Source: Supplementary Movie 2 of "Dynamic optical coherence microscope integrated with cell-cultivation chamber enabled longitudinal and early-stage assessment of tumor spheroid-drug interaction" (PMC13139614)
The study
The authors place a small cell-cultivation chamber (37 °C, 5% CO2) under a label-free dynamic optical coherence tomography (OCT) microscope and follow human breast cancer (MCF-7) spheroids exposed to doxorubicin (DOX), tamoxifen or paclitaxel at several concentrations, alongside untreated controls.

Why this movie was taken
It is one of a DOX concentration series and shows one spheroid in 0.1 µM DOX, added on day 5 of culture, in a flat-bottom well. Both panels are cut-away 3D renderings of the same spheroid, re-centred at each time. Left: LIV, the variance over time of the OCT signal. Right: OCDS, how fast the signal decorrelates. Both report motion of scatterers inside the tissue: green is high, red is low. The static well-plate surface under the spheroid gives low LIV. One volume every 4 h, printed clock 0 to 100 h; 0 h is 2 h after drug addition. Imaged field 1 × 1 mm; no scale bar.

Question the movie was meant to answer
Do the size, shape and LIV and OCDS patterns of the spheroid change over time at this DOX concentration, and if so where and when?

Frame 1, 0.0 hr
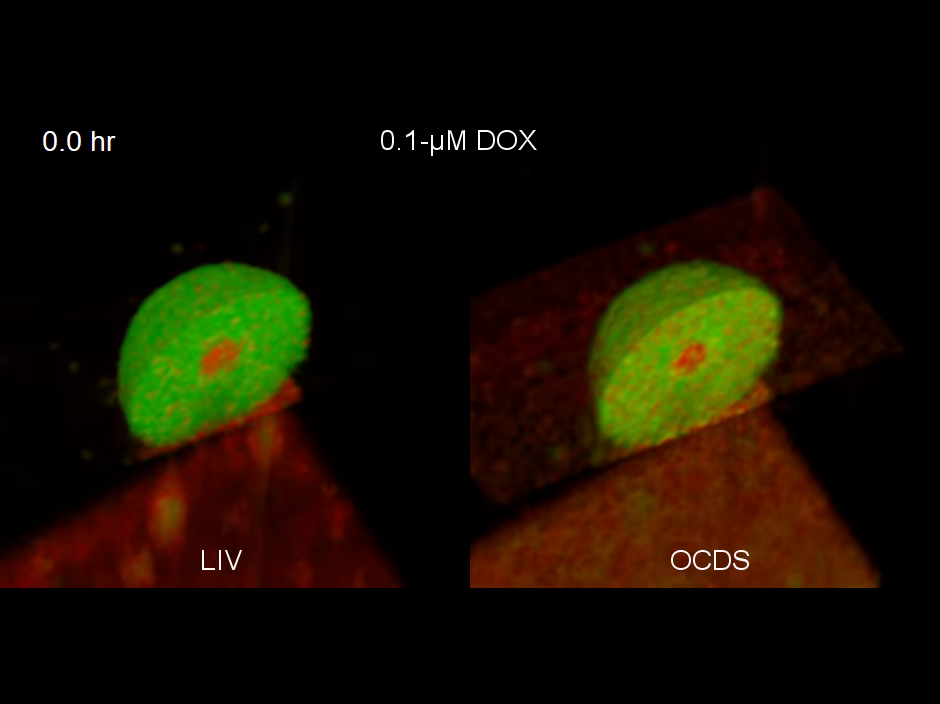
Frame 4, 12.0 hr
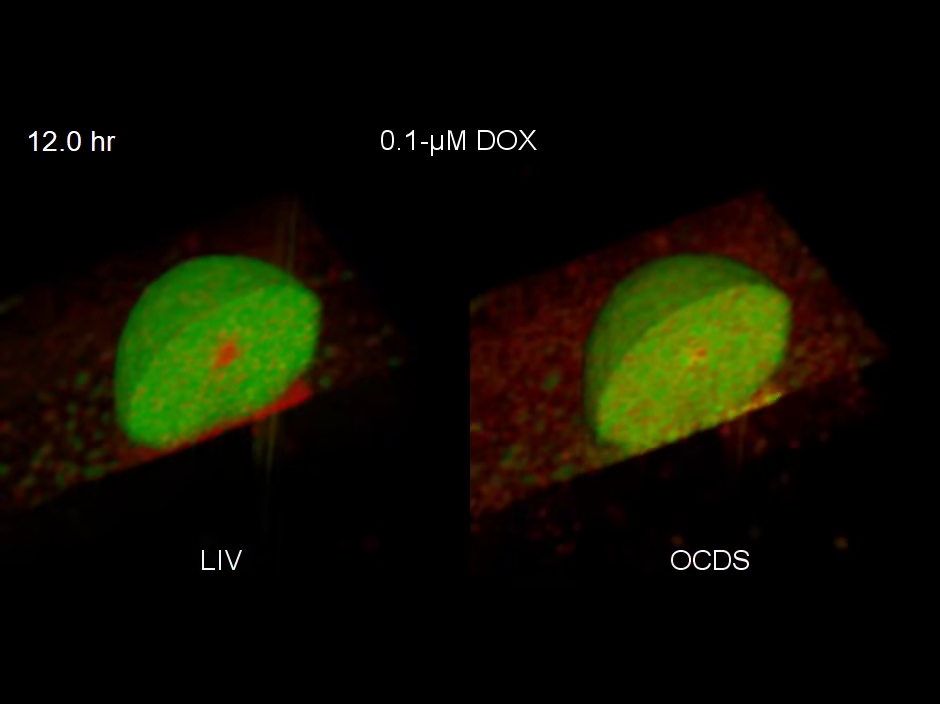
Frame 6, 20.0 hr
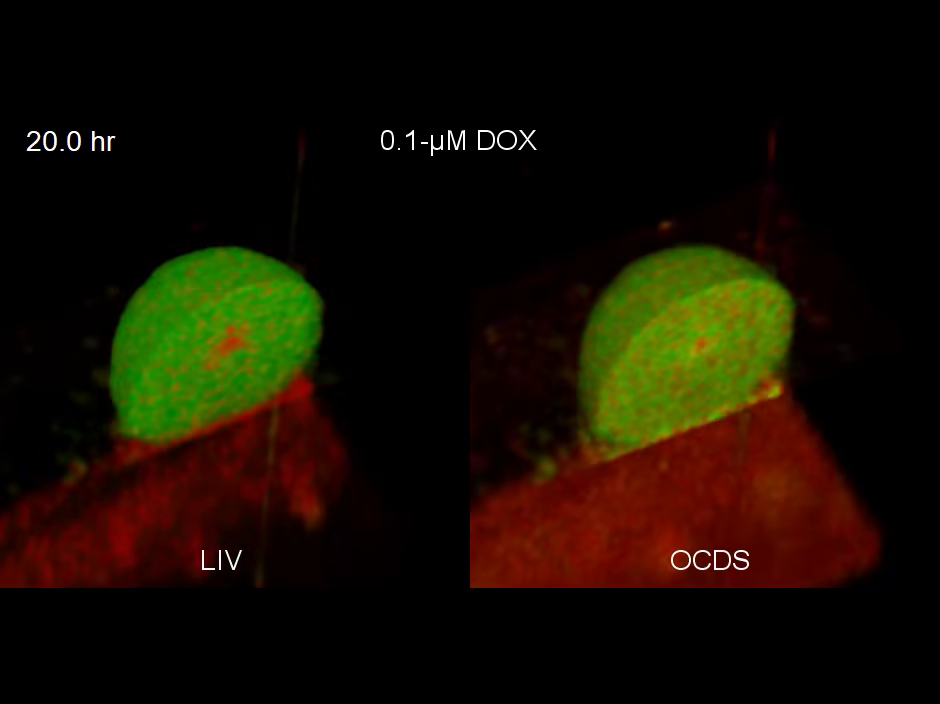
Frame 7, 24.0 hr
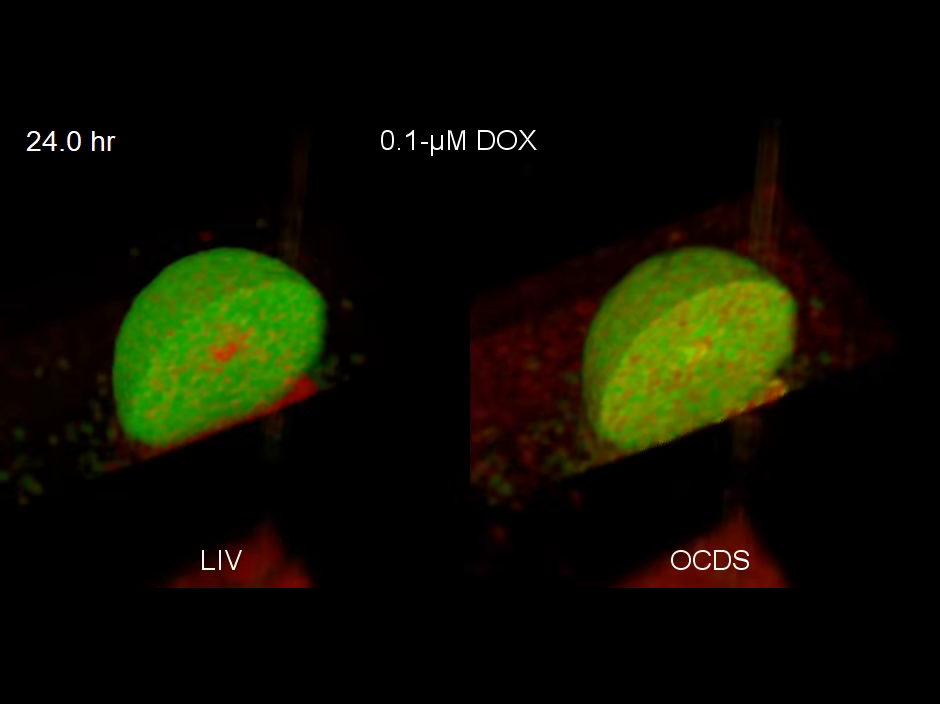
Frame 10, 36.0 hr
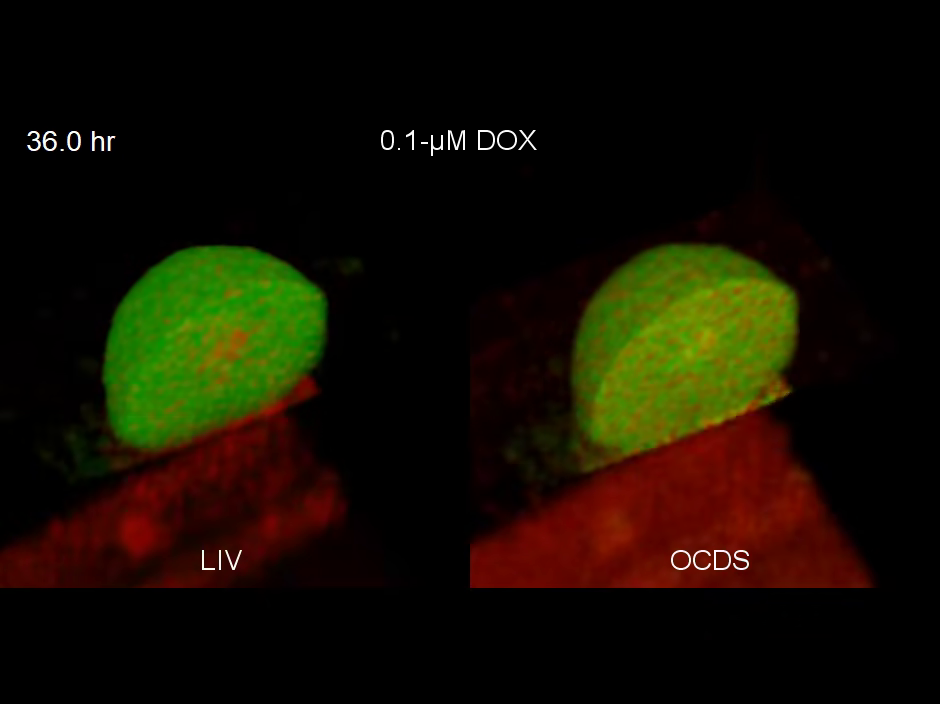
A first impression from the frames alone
The slow core disappears while the spheroid is growing, then re-forms, so size alone does not set it. Seen: a compact slow OCDS core is clear at 0-4 h, when the spheroid is smallest. It is tiny or flickering at 8-28 h and absent as a compact body at 32-40 h, when the spheroid is clearly wider. It gathers again at 48-52 h and is firm by 60 h. Established: a core caused only by diffusion-limited supply should grow with radius. Inference: supply or demand must have changed. Candidate causes are fresh medium or drug handling, a shift in oxygen use, adaptation of hypoxic cells to glycolysis, or loosening of the first core's contents so that they decorrelate faster without any recovery. The earlier notes report the same sequence in an untreated spheroid, which points away from doxorubicin and toward shared culture conditions or an intrinsic programme.

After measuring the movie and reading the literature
Spheroid core signal fades early, then returns
In five of five breast cancer spheroids that began imaging with a low-OCDS centre, with or without drug, that centre faded within about 4-12 hours, and in four of the five it came back a day or more later; why is untested, and in most of them a second motion measure outlasted the first.

In this spheroid the low-OCDS centre fades while the spheroid grows, and then returns. The largest low patch falls from 579 pixels at 0 h and 232 at 4 h to 0-25 from 8 to 44 h, then returns at 48-52 h and reaches 884 by 60 h. Projected area grows by about 40% by 40 h.

The claim that both maps show this is wrong. A low-LIV patch stays at the same site, weakening to a minimum at 36 h. With the en face sections of Fig. S1, this rejects the idea that the core only left the displayed plane. LIV outlasts OCDS in four of five spheroids that began with a core; the DOX-series control is the exception. In the main movie the returning core begins lower than the LIV remnant, but the control shows no such shift, so this is one of two.

Early loss occurs in five of five spheroids with an initial core, two of them untreated, so doxorubicin is not needed for it. Return occurs in four of five; 1 µM DOX is the exception. Published stills add a counter-case to rapid loss, 10 µM paclitaxel, whose core is still visible at 20 h.

The cause is untested. All spheroids were moved from U-bottom to flat-bottom wells just before imaging, and improved supply at that step is the leading inference, at 0.55. It would explain why a core present at 0 h is absent soon after at a larger size. Whether a common size then brings the core back is weaker, at 0.35: returns fall at roughly 30,000-37,000 pixels, but 1 µM DOX reached almost 31,800 without one and 0.1 µM PTX stayed coreless at 32,000-35,000. The reader's inference that size alone fails is therefore supported across the start of imaging, not as a general rule.

An optical change without recovery is the main rival. Low OCDS need not mean still: in late PTX 0.1 µM and TAM control cores it comes with little or no low LIV, and the authors suggest fast-moving leaked contents in such PTX-series cores. Temperature, CO2 and handling also remain open, and a synchronous rise at 12 h in two wells points to some shared component.

The source pictures this sequence and describes it for 10 µM DOX and TAM. Re-oxygenated melanoma spheroids show core loss, movement and renewed necrosis. This is a new case of a known kind, useful mainly as a caution about baseline cores. Staggered transfer, with hypoxia and death stains at 0, 36 and 60 h, would test it. Several supplementary figures of TAM and PTX wells were not viewed.

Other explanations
(1) OCDS changes without biological recovery: core contents decorrelate faster while amplitude stays low. For: LIV outlasts OCDS in 4 of 5. Also, low OCDS need not mean slow: in 0.1 µM PTX at 96-100 h the OCDS patch is 1822-1929 px while the LIV patch is 0, in the TAM control at 92-100 h it is 2367-2907 against 69-256 px, and the authors interpret the PTX-series cores as fast-moving contents. Against: in the main movie LIV also weakens to a minimum at 36 h, and its returned core is low in both maps. Likelihood 0.3; it can coexist with the transfer explanation.
(2) Core leaves the displayed plane or display drift. Against: LIV core visible in the same cut; Fig. S1 en face sections show core at 0 h, none at 20 h, little at 40 h, firm by 80 h. For: control and 1 µM DOX show a synchronous one-frame rise at 12 h in both maps, so an acquisition or environment component exists. Sole cause 0.05.
(3) Doxorubicin as cause of loss. Against: 2 untreated spheroids lose theirs. 0.03. It may still prevent return at 1 µM.
(4) Chamber warm-up, temperature/CO2 instability (35.2 °C dips, CO2 4.5-6%) or handling alone, without improved supply: 0.1. Not separable from medium and plate change with these data.

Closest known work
Nearest: PMC9876349 (opened), melanoma spheroids moved from low to normal oxygen: growth phases transiently reverse, necrotic cores shrink, move or leave, and new necrotic matter can form at the centre later. Same: core loss or displacement after a change of surroundings, then a new core. Different: controlled oxygen step, confocal markers, other cells, no dynamic OCT. PMC13139614 (source, opened): pictures this case and describes it for two high-dose wells. PMC10858208 (opened): same cells and drugs, different spheroids on days 1, 3, 6; control core only widens, which does not show the loss; some treated cores, including 0.1 µM DOX in LIV, disappear on day 6. PMC8606131 (opened): MCF-7 low-LIV and low-OCDS core taken as necrotic, enlarging over 20 h without culture support. PMC10505213: search result only. Left as new: the sequence counted across untreated and treated wells, LIV outlasting OCDS in 4 of 5, and a displaced second core in one spheroid.

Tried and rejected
Plane exit: rejected by the LIV core in the same cut and by Fig. S1. Threshold: the main result is stable, but the DOX control return moves from 24 to 36 to 44 h with threshold, and patches of 207 px (control) and 238 px (1 µM DOX) reappear for one frame at 12 h, 469 px in the control at 36 h, then 4 px at 40 h. Drug as cause of loss: rejected by 2 untreated spheroids. One fixed clock: disfavoured, return from about 22-28 h (30-min control) to 84-92 h (0.1 µM PTX), though batches differ. A strict size limit: not established, see the overlaps under best explanation. The 30-min movie has another render scale and was left out of size comparisons; its OCDS mask fails after frame 168 and those zeros were discarded. Core position was not measured in the PTX, TAM and 30-min movies.

